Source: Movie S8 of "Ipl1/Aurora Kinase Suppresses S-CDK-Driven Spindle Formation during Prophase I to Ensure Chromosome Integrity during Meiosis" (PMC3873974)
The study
The authors deplete or inhibit the kinase Ipl1 in meiotic budding yeast and test what it does to spindles and chromosomes in prophase I, including when the DNA damage response is active.

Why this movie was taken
It is a close-up of a single ipl1-mn dmc1Δ cell. Ipl1 is depleted in meiosis; dmc1Δ blocks repair of meiotic DNA breaks, which induces the damage response. Live cells were in a microfluidic chamber; images are maximum intensity projections. Top left (W=594): H2B-mCherry, nuclear DNA. Top right (W=523): Tub1-GFP, tubulin. Bottom right: merge, H2B magenta, tubulin green. Bottom left: blank except for the 5 µm scale bar. The clock runs from 0 to 3 h in 19 frames (about 10 min apart if evenly spaced); the paper gives the imaging period for this experiment as 8–11 h of the meiotic time course. Part of another cell may appear at the edge.

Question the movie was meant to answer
In such a cell, how is tubulin arranged, does this change over time, and what does the DNA mass do meanwhile?

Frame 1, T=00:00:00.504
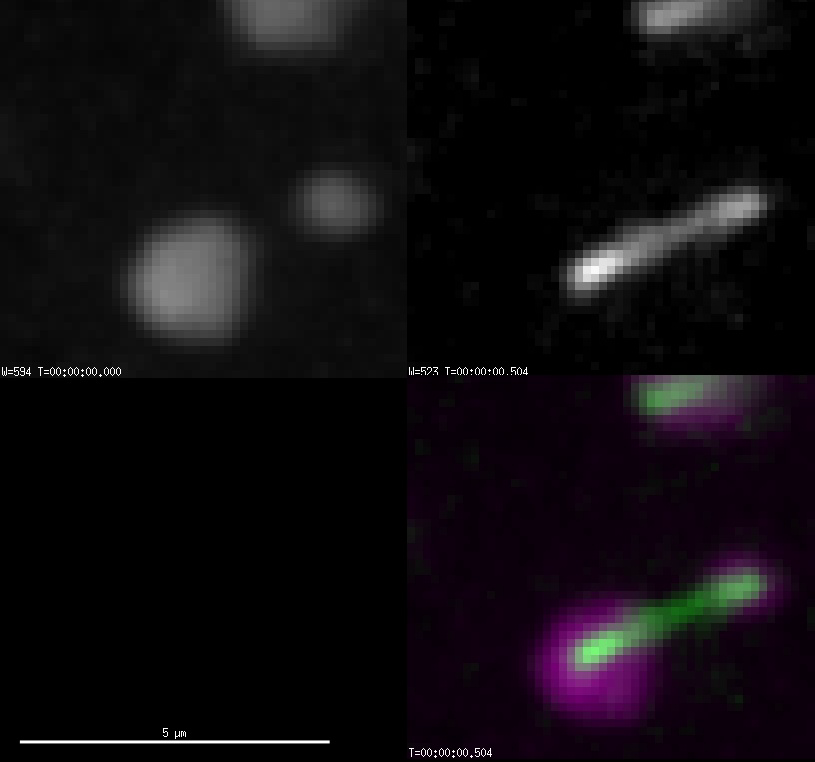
This is a budding yeast meiotic cell, whose microtubules (Tub1-GFP) all grow from spindle pole bodies embedded in the nuclear envelope. Normally the duplicated pole bodies stay together through prophase I while Spo11 breaks are repaired, then separate to build a bipolar spindle. Without Dmc1, interhomolog repair fails, and the damage response is known to hold cells in prophase by blocking Ndt80 and cyclin Clb1 (PMC6289461). Depleting Ipl1 tests whether the kinase helps keep the poles together during that arrest. Ipl1 is also known, from other work, to correct faulty kinetochore attachments.

This cell already has separated poles: tubulin forms one straight bar about 3.5 µm long, as expected of a bipolar spindle rather than the short array of unseparated poles. H2B-mCherry shows the DNA in two very unequal masses, one around each spindle end, the smaller with roughly a sixth of the signal, while the thinner, dimmer middle of the bar crosses a gap almost free of histone. Some chromatin has therefore probably been drawn to the far pole while most stayed with the other, where tubulin is densest. Biased attachment to one pole, uncorrected without Ipl1, could explain this, but kinetochores are unlabelled. One frame cannot show whether this state is stable. The neighbouring cell at the edge also contains tubulin on its DNA.

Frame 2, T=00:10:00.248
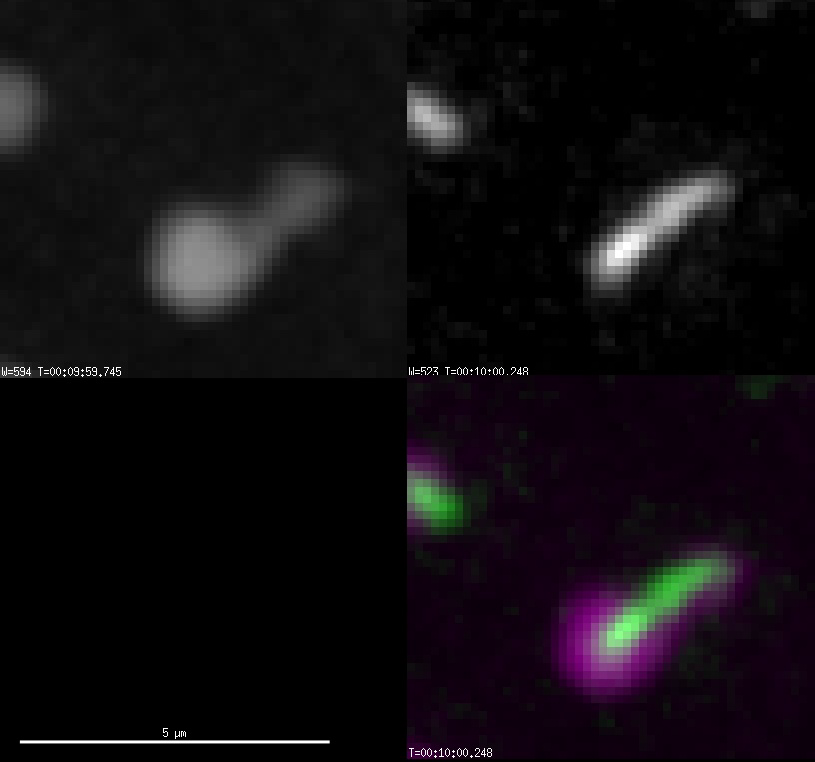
The spindle has not carried its two DNA masses further apart. Over these ten minutes the poles seem to have drawn closer, with the tubulin bar shortening from about 3.5 to 2.7 µm, although tilting in this projection would also shorten it. The H2B-mCherry masses are closer too, and a bridge of chromatin now joins them where there was a gap almost free of histone.

This argues against a completed anaphase, in which a spindle would be expected to keep elongating and segregated DNA to stay apart. More likely the chromosomes remain in one nucleus and the chromatin recoils when outward force on the poles falls. Crossovers are an unlikely tether, because without Dmc1 the breaks are not repaired from the homolog. Cohesion between sisters is a better guess: in other prophase-arrested cells made to build spindles early, sister kinetochores repeatedly split and came back together (PMC3525924). The earlier gap was therefore probably a thin stretch of chromatin rather than a true break. Tubulin along the middle is relatively brighter, as expected if antiparallel microtubules slid back into greater overlap, though tilt could also do this. The bipolar form persists and most DNA stays with the same, tubulin-rich end, so the bias in DNA distribution has not been resolved.

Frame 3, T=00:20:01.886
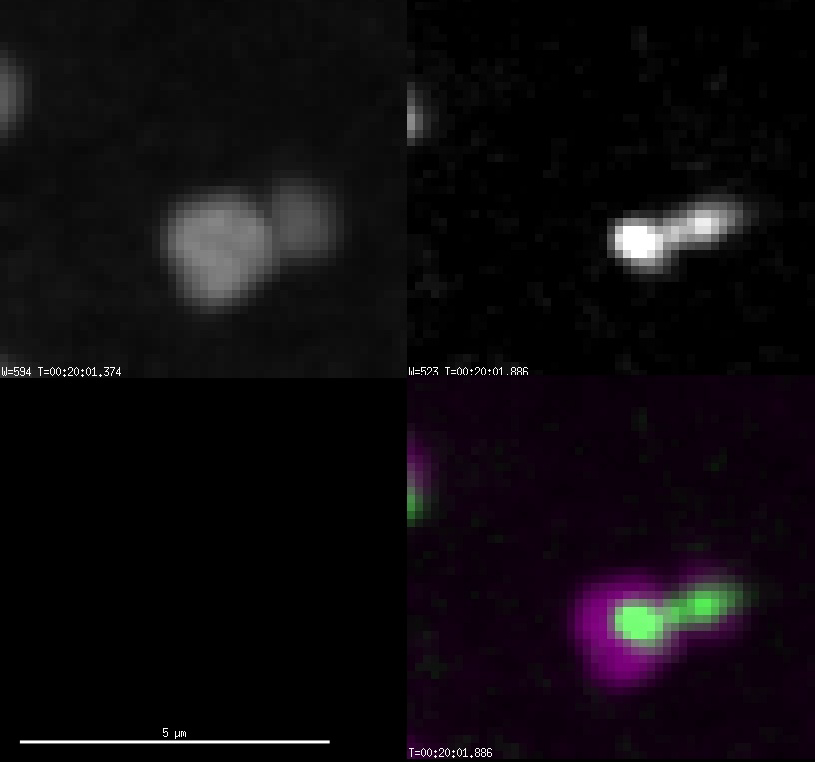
The spindle continues to shorten and its tubulin has gathered toward the ends: two foci, one per DNA mass, are joined by a thinner link, and the brighter focus lies in the larger mass. End to end it now spans about 2.2 µm, down from 2.7. The link is about as bright as the middle was ten minutes ago; it looks weak only because the foci have brightened. The change is therefore better read as microtubules concentrating near the poles, perhaps short ones regrowing there, than as loss of the interpolar bundle. Sliding into greater overlap should have made the middle denser, which is not seen. Tilt could contribute both to the shortening and to the brighter ends.

If the poles really moved inward, still-connected chromatin may be pulling them. Consistent with that, the H2B masses now abut, with only a narrow dim seam between them, and the larger one has broadened. The smaller mass keeps its own focus, so the DNA has not re-merged. The brighter focus stays with the larger mass, perhaps because more kinetochore microtubules end there, although kinetochores are unlabelled.

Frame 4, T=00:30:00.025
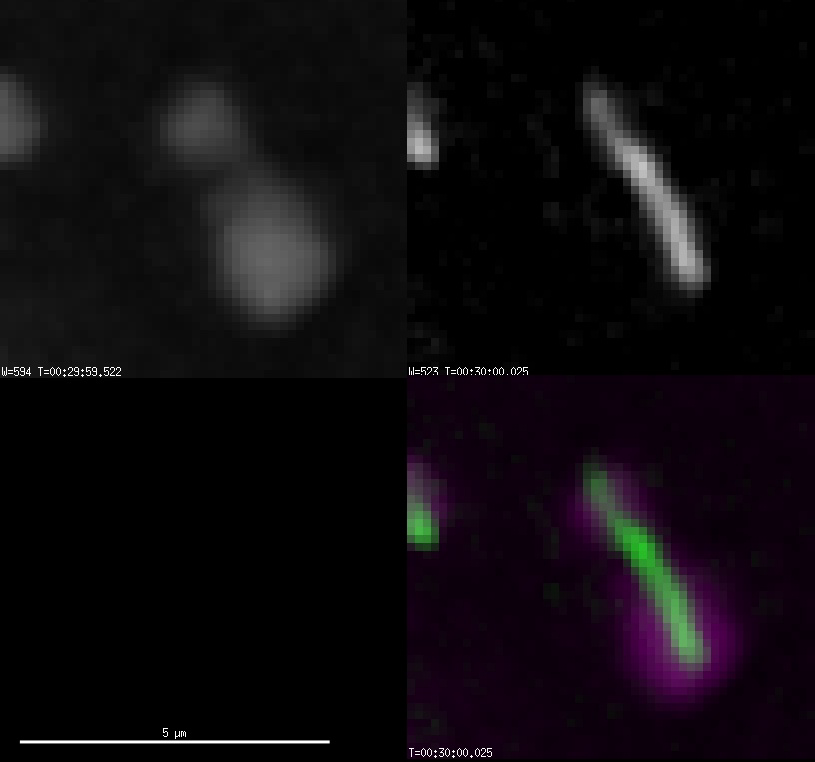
The spindle has re-elongated, or turned so that its full length now shows. Tubulin again forms one nearly continuous bar, about 3.8 µm long against 2.2, and the intense focus in the larger DNA mass has spread along it. Microtubules have probably regrown between the poles, with motors such as the kinesin-5s Cin8 and Kip1 pushing them apart. The bar is brighter from the DNA neck through the larger mass and dimmer at the small-mass end, which suggests fewer microtubules there.

The H2B masses have moved apart with the poles, from about 1.5 to 2.4 µm between centres, yet a tapering chromatin neck still joins them. That fits stretching of connected chromatin better than completed segregation, and the unequal split persists. The spindle and DNA axis also swung by roughly 100°, perhaps by nuclear rotation or movement of the whole cell. Such reorientation makes tilt a strong contributor to the earlier short length, and a tilted bar with dense ends could also have looked like two foci.

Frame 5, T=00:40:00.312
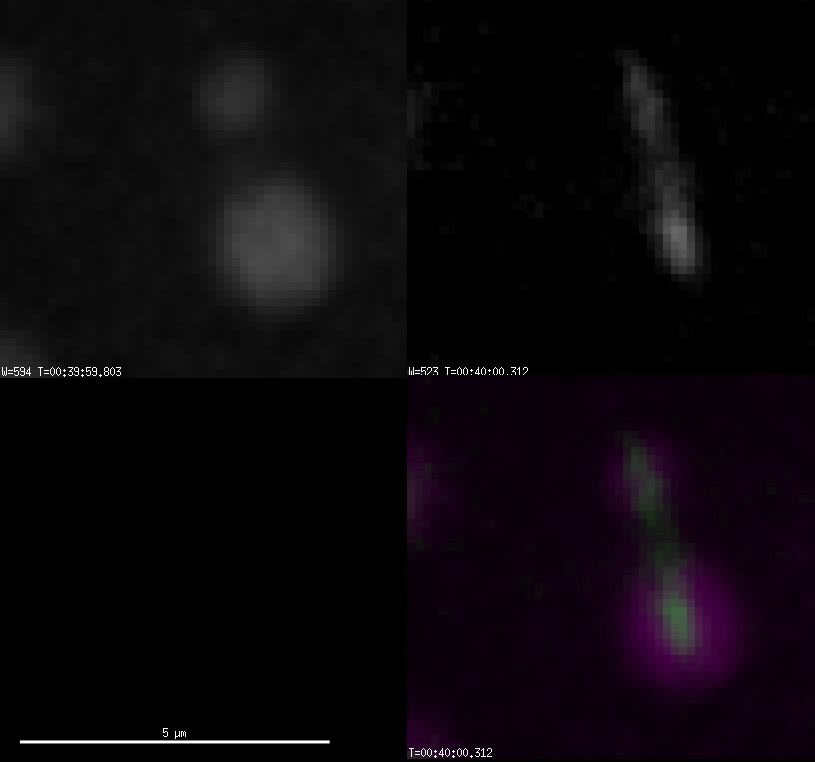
The spindle has held its length but its middle has become the weakest part. The tubulin still spans about 3.7 µm, yet it is now two unequal segments: the brightest lies inside the larger DNA mass and a weaker one in the small mass, with a faint link where the bar was brightest ten minutes ago. The neighbour dimmed even more and H2B fell too, so much of the overall loss is probably an imaging effect. That would not by itself move the peak from the neck into the larger mass. Interpolar microtubules have therefore probably been thinned relative to those near the poles.

A sparse midzone can apparently accompany poles that stay apart, at least over these ten minutes.

The H2B masses remain about 2.4 µm apart, but the tapering neck has faded almost to background and the larger mass has rounded up. Neck chromatin has probably recoiled into it, although a thin strand could escape detection in the dimmer image, so a remaining DNA link is now less certain. The unequal split persists.

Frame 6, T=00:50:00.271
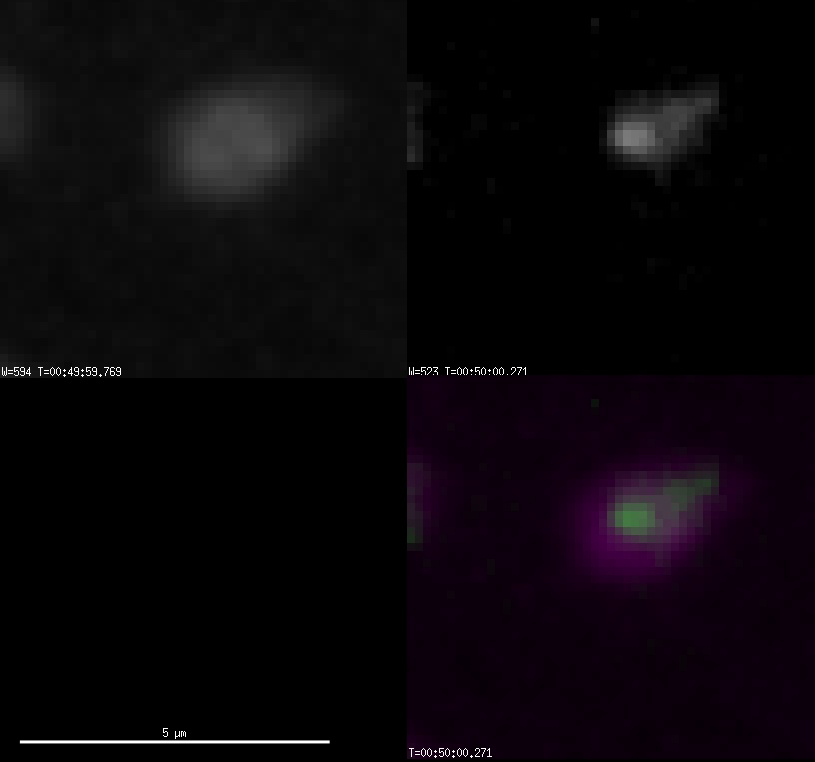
The spindle now looks short again. Tubulin spans about 2.0 µm instead of 3.7, with one bright focus inside the main DNA mass and a weaker, broad-based arm tapering toward the minor end. If the poles truly moved together, the sparse midzone at 40 min failed to hold them apart for another ten minutes. The axis has also swung by roughly 80°, however, and a spindle of unchanged length would look this short if tilted about 55–60° out of the image plane, so a real collapse is only one of two readings. The wedge shape would suit either splayed microtubules or a bar seen obliquely.

The H2B masses overlap: the small one no longer has its own peak and appears only as a dim shoulder along the weaker arm. That could be chromatin recoiling into one mass, as expected if it stayed connected within one nucleus despite the apparent gap at 40 min, or one mass lying partly in front of the other. Either way, the two masses have not moved away from each other as they would in a completed segregation.

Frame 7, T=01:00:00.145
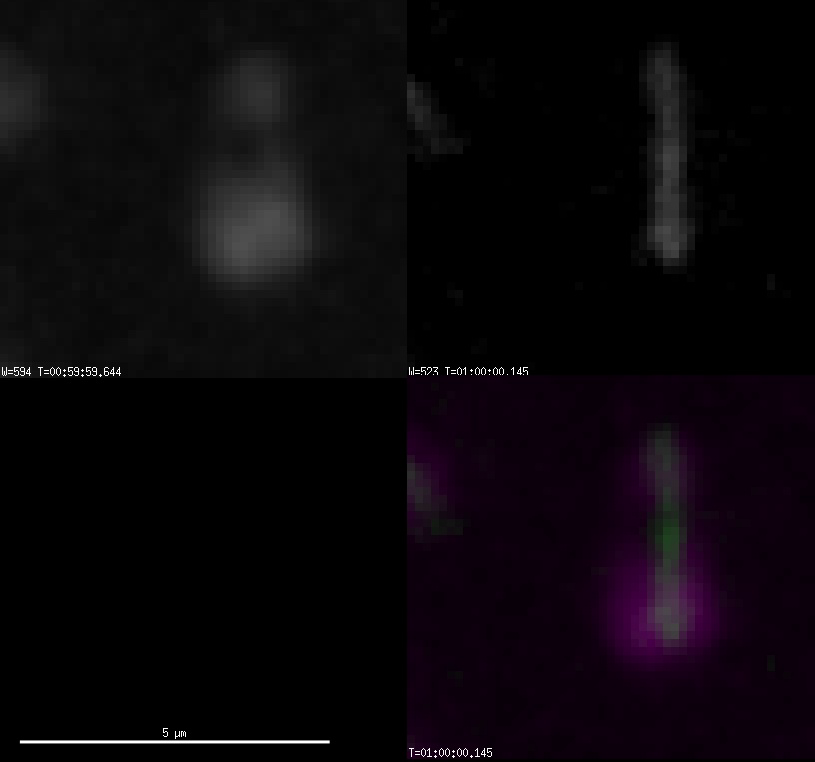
The spindle is long and bipolar again, so the short form at 50 min was either a reversible shortening or a tilted view. Tubulin forms one continuous, nearly straight bar about 3.6 µm long, up from 2.0, and the bright focus in the main DNA mass has given way to a more even signal. Interpolar microtubules have probably regrown since 40 min, because the middle, then the faintest part, is now as well filled as much of the bar.

The small H2B mass has reappeared around the weaker pole, about 2.3 µm from the large one, with a faint chromatin neck along the spindle. Its share of the H2B signal is about the same as at 40 min, near one sixth, which suggests that this pole kept its minority of the chromatin, still connected to the rest.

The axis swung by roughly 70°, and both long phases reach 3.6–3.8 µm. A tumbling spindle of fairly constant length could therefore produce much of this short–long alternation, although tilt cannot explain the thinned midzone at 40 min.

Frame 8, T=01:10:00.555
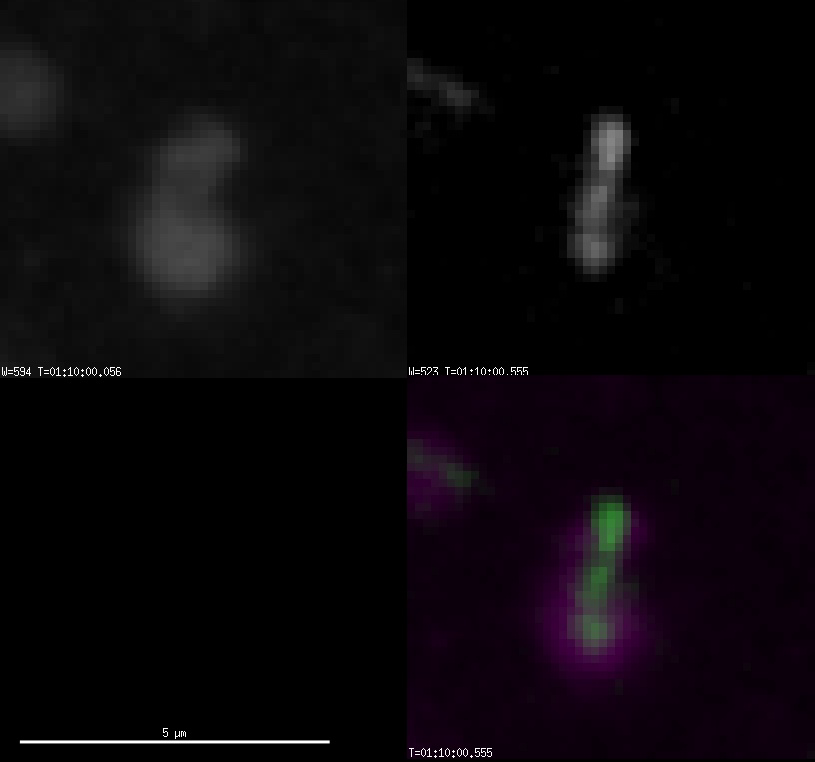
The spindle has shortened again, and its microtubule density has shifted toward the pole with less DNA. Tubulin now spans about 2.7 µm, down from 3.6, and its brightest signal lies in the minor H2B mass, with a secondary focus in the main mass and a dimmer but continuous middle. Microtubules have probably been rebuilt or bundled near the minor pole. I had treated the DNA-rich end as the lasting tubulin-rich pole; that bias is evidently changeable, so it cannot by itself explain the unequal DNA split.

The H2B masses have drawn from about 2.3 to 1.7 µm apart, and a broad chromatin bridge has replaced the faint neck, strengthening the case for DNA still linked or sharing one nucleus rather than completed segregation.

The in-plane axis turned only about 10°. Explaining the shortening by tilt alone would need roughly 40° out of plane, which is possible, but the tubulin redistribution and filled neck favour real spindle shortening with chromatin recoil.

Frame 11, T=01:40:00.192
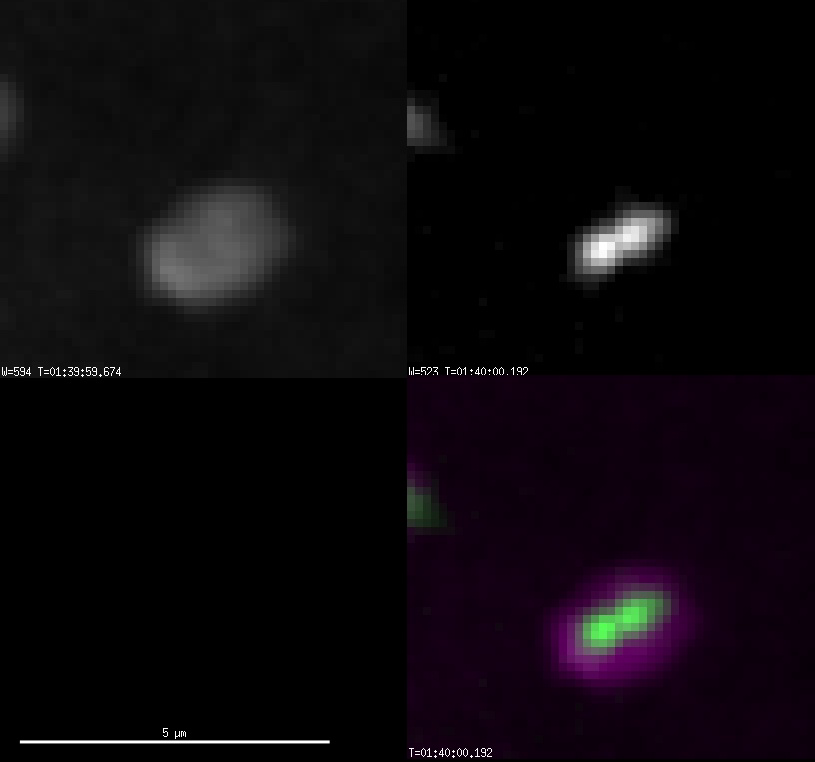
The spindle has collapsed further than before, and the cell has gathered its DNA back into one mass. Within ten minutes the 2.7 µm tubulin bar became a single compact focus about 1 µm across, and it stayed that way for at least another ten. It has now reopened into a short, bright bar about 1.9 µm long with two adjoining peaks. The poles were probably drawn close together, then began to separate again as microtubules regrew between them. An end-on spindle could mimic the focus, but the bar now seen side-on is still short, which favours real shortening. The neighbour's tubulin also brightened, so imaging may explain part of the gain.

The minor H2B mass shrank to a shoulder, then merged into a rounded mass that is now oval along the spindle. The unequal split I treated as persistent was reversible, strong support for DNA kept in one nucleus, probably still linked, rather than completed segregation.

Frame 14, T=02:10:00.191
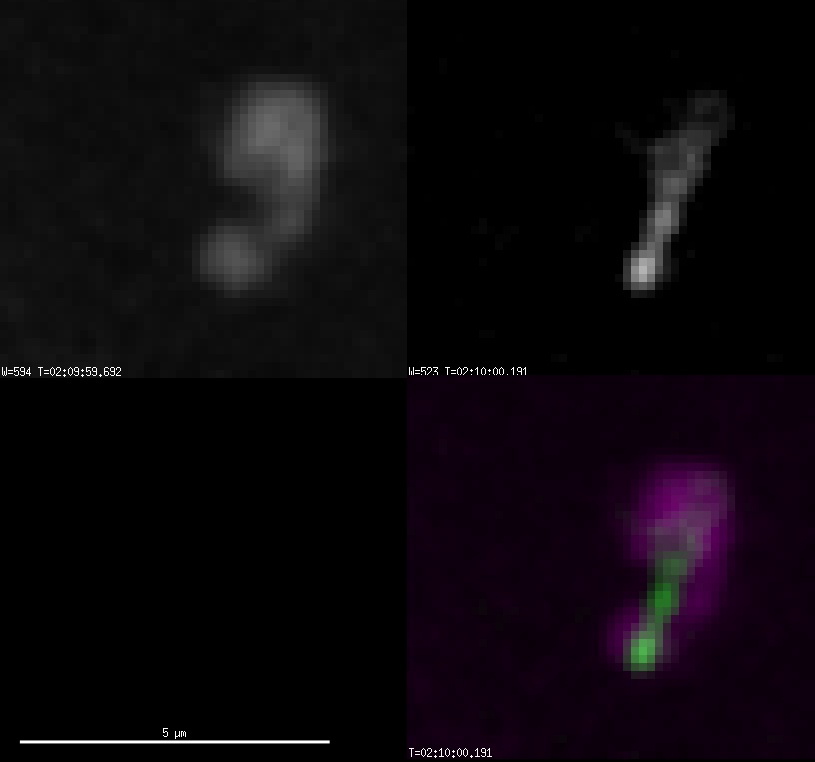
The cell has rebuilt a long bipolar spindle and pulled its single DNA mass apart again, the first full cycle from a compact focus back to a separated state. The tubulin lengthened at every step although the axis swung repeatedly, from about 1.9 to 2.2, 2.6 and then 3.6 µm, which favours real growth over a change of tilt. The last value includes faint strands at the dim end; the dense part of the bar reaches about 2.9 µm. Interpolar regrowth and sliding probably drove this. It does not exceed the earlier 3.6–3.8 µm, so it need not be anaphase, but the frayed end hides where that pole lies.

The microtubules became asymmetric as they lengthened: one pole kept a bright focus, while the other end dimmed and finally frayed into faint strands within the larger H2B mass. These could be splayed kinetochore or cytoplasmic microtubules.

The DNA first became notched, then curved around a histone-poor region, possibly the nucleolus. It now forms a large mass, a small mass at the bright pole, and a curved chromatin arm between them. The arm bows away from the spindle, so it is not a taut link; only some chromatin may be under tension.

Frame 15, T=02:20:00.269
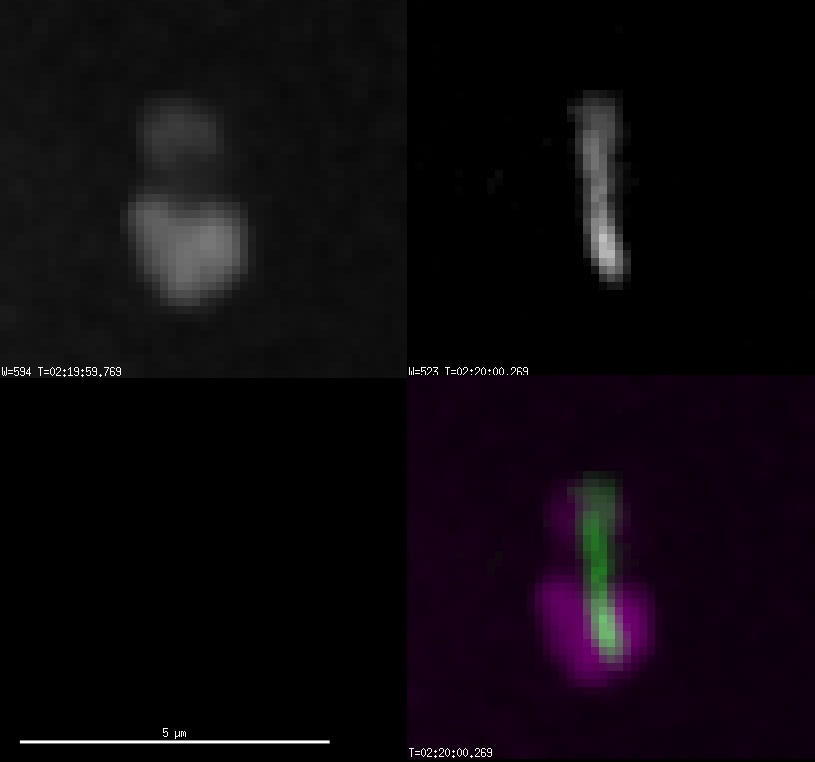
The spindle stays long and bipolar, but the balance of DNA between its ends appears to have reversed. At 2:10 the bright tubulin pole carried the small H2B mass and the dim, frayed pole the large one; now the bright pole lies inside the large mass, and the dim, broadened pole holds the small one. If tubulin marks the same poles, much of the chromatin moved along the spindle within ten minutes, which would need DNA still connected and attachments that can be lost or remade. Alternatively, the nucleus flipped end for end and microtubule density shifted, as it did at 1:10. With large swings already seen, my earlier inference that one pole kept its minority is unsafe.

The curved chromatin arm is gone, probably drawn into the large mass, which is now notched where the spindle enters; only faint histone signal spans the gap. The tubulin bar is about 3.2 µm, slightly shorter than before, and the middle is better filled, so there is still no sign of anaphase elongation.

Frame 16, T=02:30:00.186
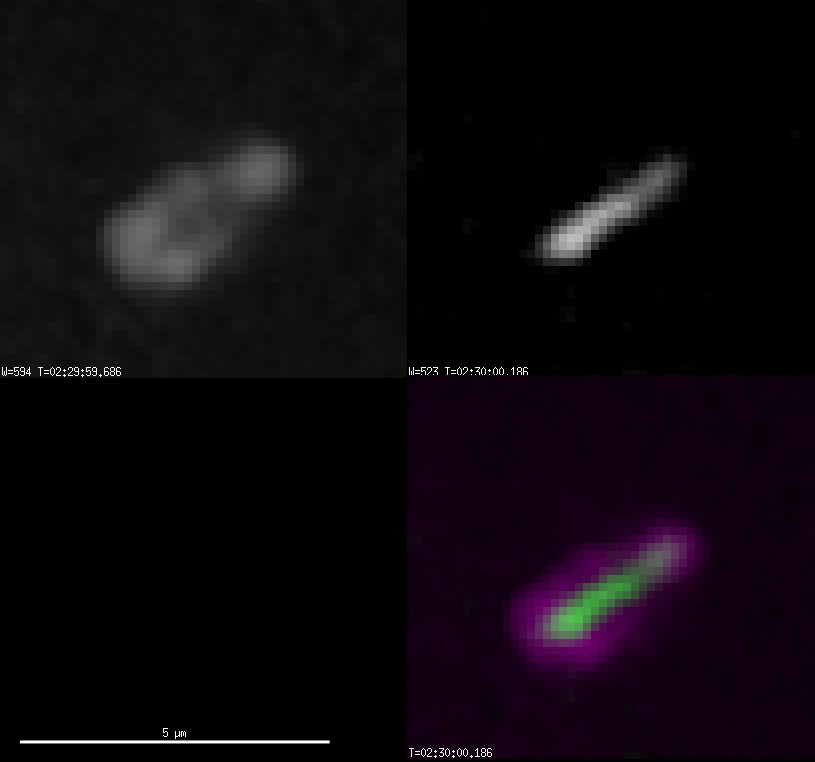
The cell keeps its bipolar spindle and most of its DNA at the tubulin-rich pole, but the chromatin has spread back along the microtubules. The H2B masses stay about 1.9 µm apart, yet the nearly empty gap now contains histone again: two arms reach from the large mass along either side of the spindle toward the small one. This again favours linked DNA in one nucleus over segregation.

The histone-poor space between the arms lies along the tubulin bar, so here it is probably a channel occupied by the spindle; the nucleolus I suggested at 2:10 is less needed, although projection could align them by chance.

The broadened weak pole has become a narrow taper inside a more compact, brighter small mass, as if its microtubules were gathered together, while tubulin filled in from the strong pole through the middle. The bar is about 2.9 µm against 3.2, a difference that tilt could explain as the axis swung roughly 60°. The DNA imbalance did not reverse again.

